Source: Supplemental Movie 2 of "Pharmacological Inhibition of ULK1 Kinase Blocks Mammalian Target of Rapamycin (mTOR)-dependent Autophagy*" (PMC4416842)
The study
The authors test small-molecule inhibitors of the autophagy kinase ULK1, including MRT68921, in mouse embryonic fibroblasts (MEFs), and ask whether effects in cells come through ULK1.

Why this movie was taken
It follows autophagic structures live in ULK1/2 double-knockout MEFs re-expressing ULK1 and stably expressing GFP-LC3 (green; LC3 is a marker of forming and complete autophagosomes). Movie 1 uses wild-type ULK1; Movie 2 uses M92T, a gatekeeper-residue mutant made to try to prevent inhibitor binding while keeping ATP binding. Four panels: top left, complete medium (ctrl); top right, complete medium + 1 µM MRT68921; bottom left, EBSS (amino acid starvation); bottom right, EBSS + 1 µM MRT68921. Images were taken every 30 s; the printed clock runs from 0 to 86 min. A scale bar is shown, but its length is not stated for the movie.

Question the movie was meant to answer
Does the GFP-LC3 pattern change over time in each condition, and do number, timing, brightness or shape of any structures differ with starvation or inhibitor?

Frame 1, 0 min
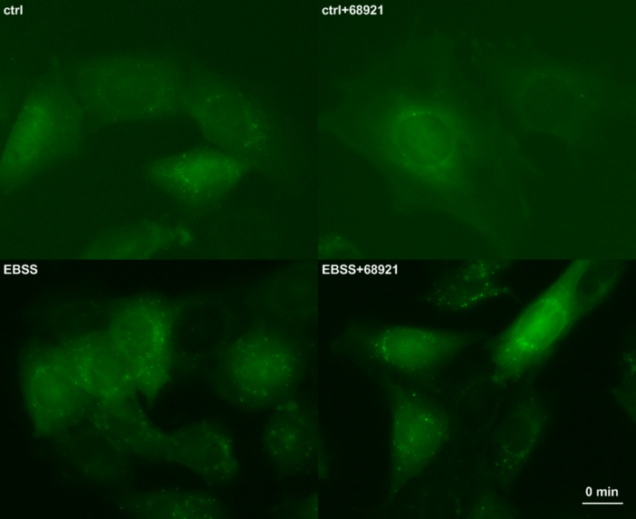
These fibroblasts carry GFP-LC3, which is diffuse through cytosol and nucleus until LC3 is conjugated to phosphatidylethanolamine on autophagic membranes, where it concentrates into puncta. With amino acids plentiful, mTORC1 restrains the ULK1 complex (ULK1, ATG13, FIP200, ATG101). Starvation releases it, and ULK1 then promotes VPS34 lipid kinase activity and LC3 lipidation on growing phagophores. Autophagosomes close and fuse with lysosomes, whose acid quenches GFP, so puncta mostly report structures before acidification, and their number reflects formation minus clearance. MRT68921 tests what ULK1 activity contributes: blocked initiation should deplete puncta, whereas blocked maturation should make them persist or enlarge. If the re-expressed ULK1 is M92T, as is probable, an inhibitor acting through ULK1 should do less here.

At 0 min, starved cells already hold many puncta, with or without inhibitor, some gathered beside the nucleus and others spread to the cell edge. The response was therefore probably under way before imaging began, although the treatment timing is not given. Fed cells show fewer, with clusters in some untreated cells and only a few near the nuclear rim in the inhibitor panel, where few cells are visible. Background differs between panels, so brightness cannot be compared directly, and one frame cannot separate new formation from slow clearance.

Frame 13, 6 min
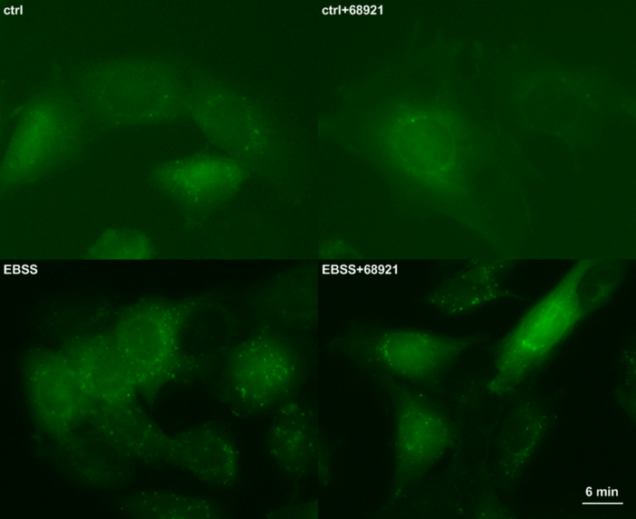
Starved cells without the inhibitor appear to be building autophagic structures faster than they clear them: their detectable puncta rise by about a third over these six minutes. The rounded cell, the grouped cells and the arm running to the smaller lower cell all gain, so the response is shared across the field. Autophagosomes in other cells typically take several minutes to form, so new LC3 lipidation fits this pace, although focus matters in thick cells. In the rounded cell, short LC3-positive rods also spread outward from a central focus by 6 min, and coarse clumps form near its edge. The rods could be autophagosomes lined up on microtubules that converge near the centrosome, LC3-coated membrane tubules, or GFP-LC3 on the microtubules themselves, since LC3 binds microtubules (PMC2843706).

Starved cells with MRT68921 keep their puncta but show no consistent gain. In the elongated cell, bright material stays gathered beside the nucleus, perhaps because dynein carries autophagosomes toward the centrosome. Six minutes cannot separate persistence from balanced turnover.

Fed cells change little: a few puncta remain at the nuclear rim with inhibitor. One untreated cell at the field's lower edge pulls in its ragged margin, becoming compact by about 5 min; this is probably actomyosin-driven retraction, not evidence of autophagy.

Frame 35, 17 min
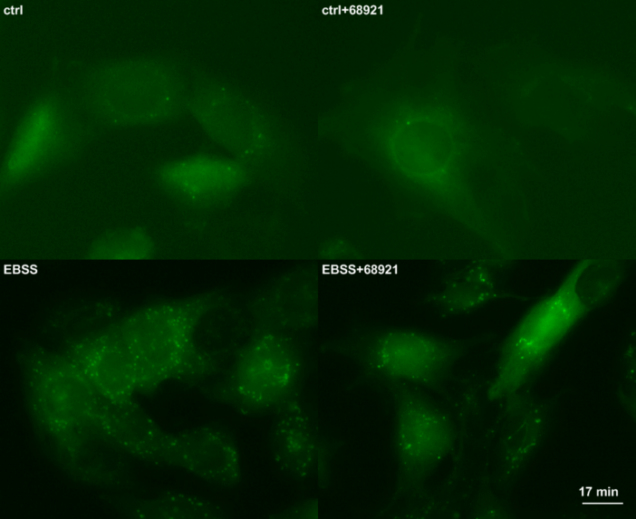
Starved cells without inhibitor keep adding autophagosomal structures faster than they clear them, and by 17 min they hold about twice as many puncta as at the start. The gain continues around the nuclei of the grouped cells and along the arm; a focus shift probably contributes, since the upper cell's nuclear outline fades. The rounded cell shows little further gain. Its radiating rods merge by about 13 to 15 min into a few LC3-positive strands that meet at a central spot, then begin to fade as puncta collect in a bright patch at the cell edge. Tracks or tubules that last for minutes and then empty toward the edge would fit this, but light microscopy cannot tell them apart.

With MRT68921, starved cells gain only slightly. The thin cell beside the elongated cell's tail forms a similar continuous strand across its nuclear region from about 14 min, ending in a bright punctum, so strands are not confined to untreated cells. The elongated cell's juxtanuclear material separates into coarse clumps, while the upper cell's puncta draw together, probably through microtubule transport or cell retraction. Ongoing formation, perhaps by resistant M92T, and slow clearance would both preserve the pool.

Untreated fed cells lose some puncta, most clearly the small bright cell, suggesting clearance exceeds low basal formation, though focus may contribute. In the left-hand fed cell, LC3 begins to outline a dark vacuole, first faintly at about 9 min and more clearly by 17 min. Fed cells with inhibitor keep only one or two bright puncta.

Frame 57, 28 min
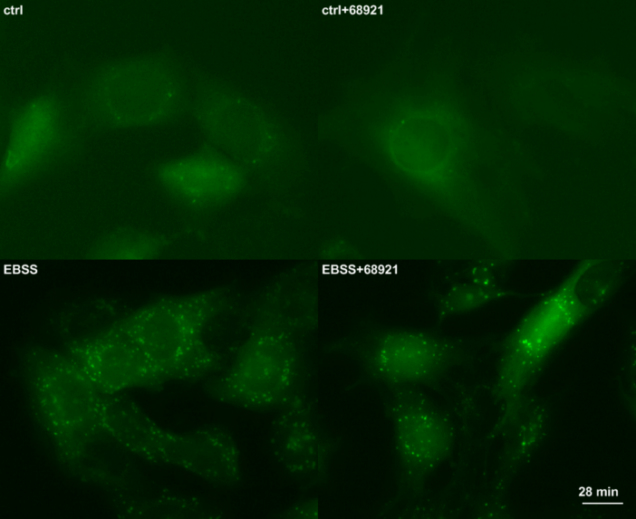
Starved cells with MRT68921 now also gain autophagosomal structures, by about a quarter in these eleven minutes, after little change in the earlier intervals. The lower-left cell goes from a few puncta to many around and over its nucleus, the cell above it also becomes more punctate, and the elongated cell keeps its bright juxtanuclear patch while separate puncta multiply around it. Formation therefore probably continues despite the inhibitor, as expected if M92T resists it, but slowed lysosomal clearance would also build up the pool. Focus may contribute in these thick cells. The thin cell's strand breaks up into separate puncta by about 25 min. The upper cell draws in, leaving thin processes, and its puncta become coarser, perhaps by clustering or fusion.

Without inhibitor, starved cells still gain puncta, but more slowly than before, most clearly along the arm toward the smaller lower cell. The balance between formation and clearance is therefore closer but not yet reached. The rounded cell spreads, its strands disappear and its edge clumps disperse, so those were at least partly clusters.

Fed cells keep few puncta, and almost none with inhibitor. MRT68921 therefore does not cause obvious accumulation when amino acids are available. The left-hand untreated fed cell's vacuole now carries a distinct LC3 ring, which suggests LC3 conjugated to an existing vacuole membrane rather than a new autophagosome.

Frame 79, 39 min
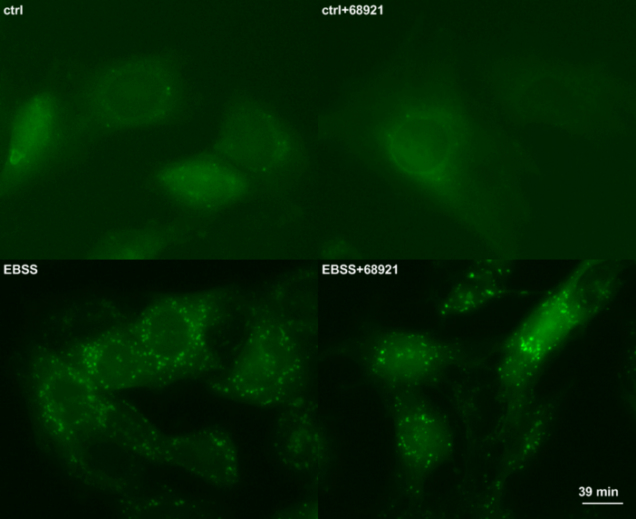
Starved cells with MRT68921 go on enlarging their autophagosomal pool, again by about a fifth, while cells without inhibitor gain only until about 33 min and then level off. With the inhibitor, the elongated cell's juxtanuclear patch grows coarser from about 30 min as more puncta gather there. Dynein-driven clustering would explain this, although growth or fusion of individual structures remains possible. The retracted upper cell becomes fuller and shows more separate puncta. Continued formation by a resistant ULK1 fits this rise, but slow clearance could also produce it.

Without inhibitor, puncta stay abundant, and the upper cell of the group shows them more clearly encircling its nucleus, partly through focus. The rounded cell keeps spreading, and its puncta become more numerous and more widely scattered. The levelling of the whole field suggests that formation and clearance are coming into balance.

Fed cells still hold few puncta in either condition. The LC3 ring on the untreated left-hand cell's vacuole keeps brightening. It is larger than the puncta and surrounds a dark lumen that was visible before LC3 arrived, as expected when LC3 is attached to a single-membrane vacuole such as a macropinosome. In other cells that route does not need the ULK1 complex (PMC5813257).

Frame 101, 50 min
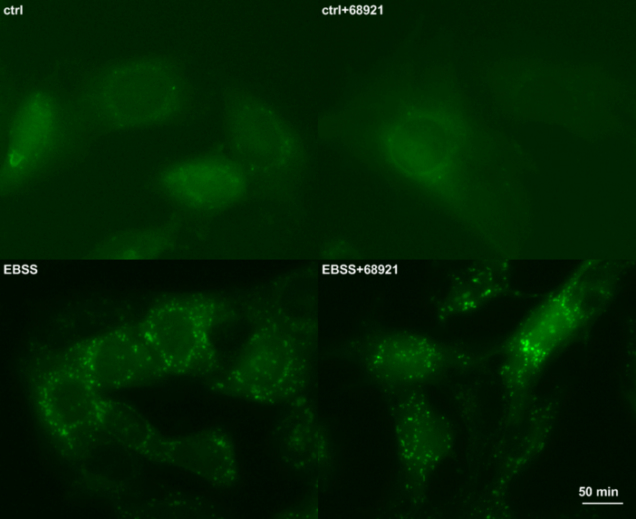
Starved cells without inhibitor now draw their autophagosomal pool inward rather than enlarging it. Puncta crowd around the nuclei of the upper and left-hand cells from about 44 min, while the left-hand cell's outer margin holds fewer. Dynein-driven transport toward lysosome-rich cytoplasm would explain this, and some peripheral puncta may have been cleared or lost from focus. The rounded cell still holds puncta across its body, so turnover there looks balanced. The small cell below it loses puncta but also blurs, so focus probably explains much of that loss.

With MRT68921, the pool still grows, by about a tenth. The lower-left cell again becomes more punctate as it lengthens, with many small, separate puncta along its body by 50 min, and the cell above it gains too. This suits continued formation by a resistant ULK1, although spreading could also reveal crowded puncta and slow clearance could retain them. The elongated cell holds its juxtanuclear patch throughout the interval.

Fed cells stay sparse in puncta in both conditions, so the abundant pool still depends mainly on starvation. The LC3 ring on the untreated left-hand cell's vacuole persists, so LC3 can remain for many minutes on a membrane in well-fed cells without a matching rise in autophagosomes.

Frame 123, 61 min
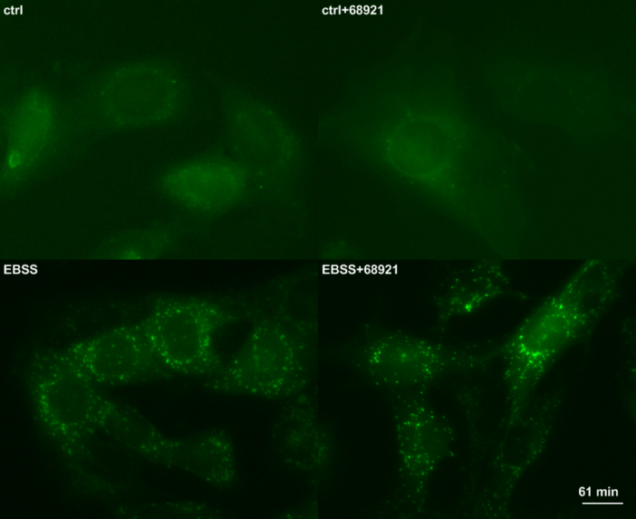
Starved cells without inhibitor redistribute an autophagosomal pool of roughly constant size, whereas those with MRT68921 still add to theirs, by about 15 percent. With the inhibitor, the elongated cell's compact juxtanuclear patch opens from about 55 min into an arc along the nuclear edge, with separate puncta just beyond it. At the same time, a thin, straight LC3-positive strand extends from this cluster toward the cell's tail and is still there at 61 min. A microtubule track occupied by closely spaced autophagosomes or an LC3-coated tubule would both look like this. The clearer nuclear outline suggests focus or cell shape also changed. The upper cell gathers some puncta into a bright clump near its lower margin while many others stay separate, which fits clustering but does not exclude fusion. The lower-left cell stays densely punctate.

Without inhibitor, puncta still surround the nuclei of the grouped cells, and some spread back toward the left-hand cell's outer margin, so inward movement was not lasting. Near-balanced turnover fits, but slow turnover would look similar.

Fed cells keep few puncta in both conditions, and the untreated left-hand cell's vacuole keeps its LC3 ring.

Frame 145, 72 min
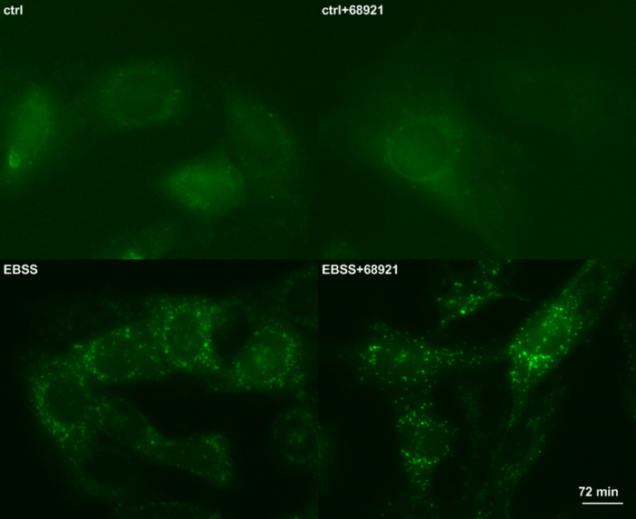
Starved cells with MRT68921 reach a plateau, with their puncta most numerous at about 70 min, and now mainly rearrange the pool. In the elongated cell, the juxtanuclear arc tightens by about 64 min into a nearly continuous line, and the strand toward the tail stays attached to it through 72 min, with only the line beginning to loosen. A strand that keeps its place for more than 15 minutes is unlikely to be a chance alignment. It could be a stable microtubule track carrying a queue of autophagosomes near the centrosome, or a membrane tubule; LC3-marked tubules drawn from autolysosomes have been seen in other cells when VPS34 is blocked (PMC4585463). In the lower-left cell, puncta collect at opposite sides of a now clearer nucleus, while the cell above it sends more of them into its arm toward the elongated cell. The upper cell's bright clump loosens, favouring clustering over permanent fusion.

Without inhibitor, the left-hand cell's puncta lie mostly along its outer margin, and the rounded cell draws its puncta into a more compact ring around the nucleus. Some look fainter, probably through bleaching, with clearance or focus as alternatives.

Fed cells stay sparse, although the inhibitor-treated cell gains a few small puncta around its nucleus after about 64 min. The starved pool's persistence with MRT68921 still fits resistant ULK1, but does not measure flux.

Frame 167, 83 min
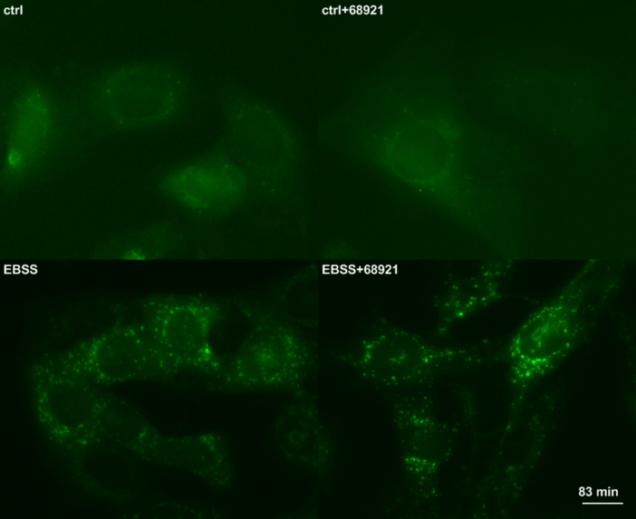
Starved cells with MRT68921 now gather much of their persistent autophagosomal pool close to their nuclei. In the elongated cell, the strand toward the tail thins and shortens from about 74 min, leaving a short bright rod and a file of separate puncta in the tail by about 80 min. It therefore lasted roughly 20 minutes before coming apart; a tubule that fragments and a microtubule track that empties would end the same way. Puncta then outline this cell's nucleus by 81 to 83 min and crowd at the pole facing the tail, as expected if dynein carries them toward the centrosome. The lower-left cell packs puncta into a compact band at one nuclear pole, and the cell above rings its nucleus while keeping a string in its arm. Sharper nuclear outlines mean focus contributes too.

Without inhibitor, the upper cell builds a bright corner clump, while the rounded and smaller lower cells keep most of their puncta as the whole field dims, probably by bleaching. Faintness there is not good evidence for faster clearance.

Fed cells remain sparse, with a few more small puncta around the nucleus of the inhibitor-treated cell. A starved pool that survives inhibitor this long fits resistant ULK1, but slow clearance remains possible.

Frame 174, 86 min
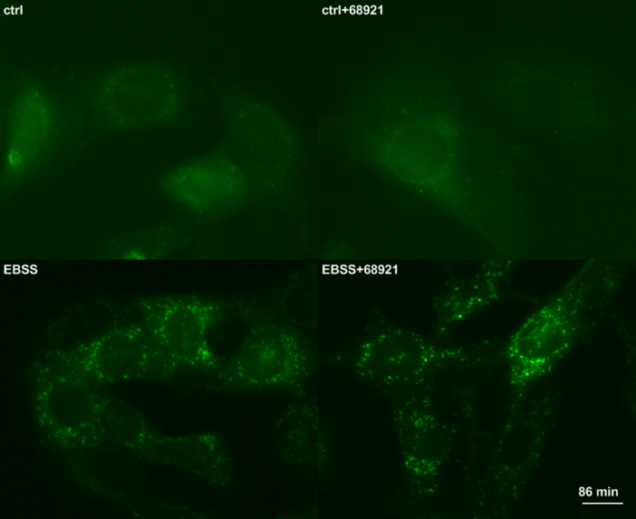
Starved cells end the movie still holding their autophagosomal pool, and these last three minutes bring only local rearrangement, with no clear gain or loss. With MRT68921, the lower-left cell's compact band loosens into a small open cluster at the same nuclear pole, while the elongated cell keeps its puncta crowded at the pole facing its tail. Short microtubule-based movements within a retained cluster would explain both.

Without inhibitor, the upper cell's corner clump persists but shifts shape. The rounded cell keeps its rim of puncta without visible loss.

Fed cells remain sparse. The inhibitor-treated cell still carries its few small perinuclear puncta, and the untreated left-hand cell still carries its LC3-ringed vacuole. Across 86 minutes, puncta abundance follows starvation far more than inhibitor, as expected if resistant ULK1 keeps initiating autophagy. The inhibitor still came with a later rise and brighter, coarser puncta, so the cells may not be wholly insensitive to it. Slow clearance of structures made before imaging could contribute to the pool; a flux test blocking lysosomal degradation would be needed to separate these.

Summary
Amino acid loss relieves mTORC1's restraint on ULK1, which promotes VPS34 activity and LC3 lipidation; GFP-LC3 then concentrates on autophagic membranes until lysosomal acid quenches it. Puncta number therefore reflects formation minus clearance. The starved cells already carried puncta at 0 min, so their response had probably begun. Without inhibitor, puncta roughly doubled by 17 min, levelled at about 33 min and then moved between nuclear rim and cell margin. With MRT68921, puncta held steady at first, rose from about 17 min and kept rising to about 70 min, ending nearly as numerous but coarser and brighter. LC3-positive strands formed in three starved cells; in the elongated inhibitor-treated cell one lasted about 20 min before coming apart. Fed cells had few puncta throughout; inhibitor-treated ones gained only a few small ones after about 64 min. One untreated fed cell slowly coated a vacuole with LC3. Continued signalling by an inhibitor-resistant M92T enzyme is the likely explanation for the starved pool, but the movie itself does not confirm the genotype or measure flux.

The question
The movie answers this well descriptively. Puncta increase in starved cells with or without MRT68921, and fed cells remain sparse in both conditions. The inhibitor delays the rise: half of it is reached at about 30 min, against 12 min without inhibitor. It also makes more puncta coarse and bright, about a fifth against a few percent near the end. The companion wild-type movie shows a stronger version of both effects: with inhibitor its early puncta fall, the rise starts only at about 38 min, and fewer, larger structures then collect. The same laboratory later described slow, enlarged and stalled autophagosomes in MRT68921-treated MEFs, and reported that M92T rescues the defect (PMC7652397). This movie fits a substantial rescue, with some delay remaining. Only a few cells are shown per panel, and focus, bleaching and display scaling limit brightness comparisons. Lysosomal blockade with bafilomycin would separate continued formation from slow clearance.

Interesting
First, starved nuclei lose diffuse GFP-LC3 as puncta increase. The lower-left inhibitor-treated cell's nucleus goes from about 1.2 to 0.8 times its surrounding cytoplasm by 86 min, while a fed untreated nucleus changes little (about 1.0 to 0.9). Deacetylation is linked to LC3 leaving the nucleus in mammalian cells (PMC8386632), but starved COS-7 and HeLa cells did not show a fall in this ratio (PMC2843706). Confidence is low to moderate, because flattening and out-of-focus light could contribute. Confocal stacks with a non-lipidatable LC3 G120A control would test this.

Second, the left-hand untreated fed cell has a dark vacuole at 0 min whose edge gains LC3 from about 9 min, is a distinct ring by 28 min and keeps brightening to 86 min. LC3 arriving on an existing vacuole suggests single-membrane conjugation, which can occur without the ULK1 complex (PMC5813257). Similar rings appear in a starved, inhibitor-treated cell of the wild-type movie. Confidence is moderate. Dextran uptake, electron microscopy and FIP200 or ATG16L1 WD40-domain mutants would test it.

Third, the remaining delay and coarse puncta with MRT68921 could reflect incomplete resistance of M92T, effects on other kinases such as TBK1, or differences between the few cells shown. Confidence is low. Dose series, many-cell tracking, tandem mCherry-GFP-LC3 and ULK1 substrate phosphorylation would help.

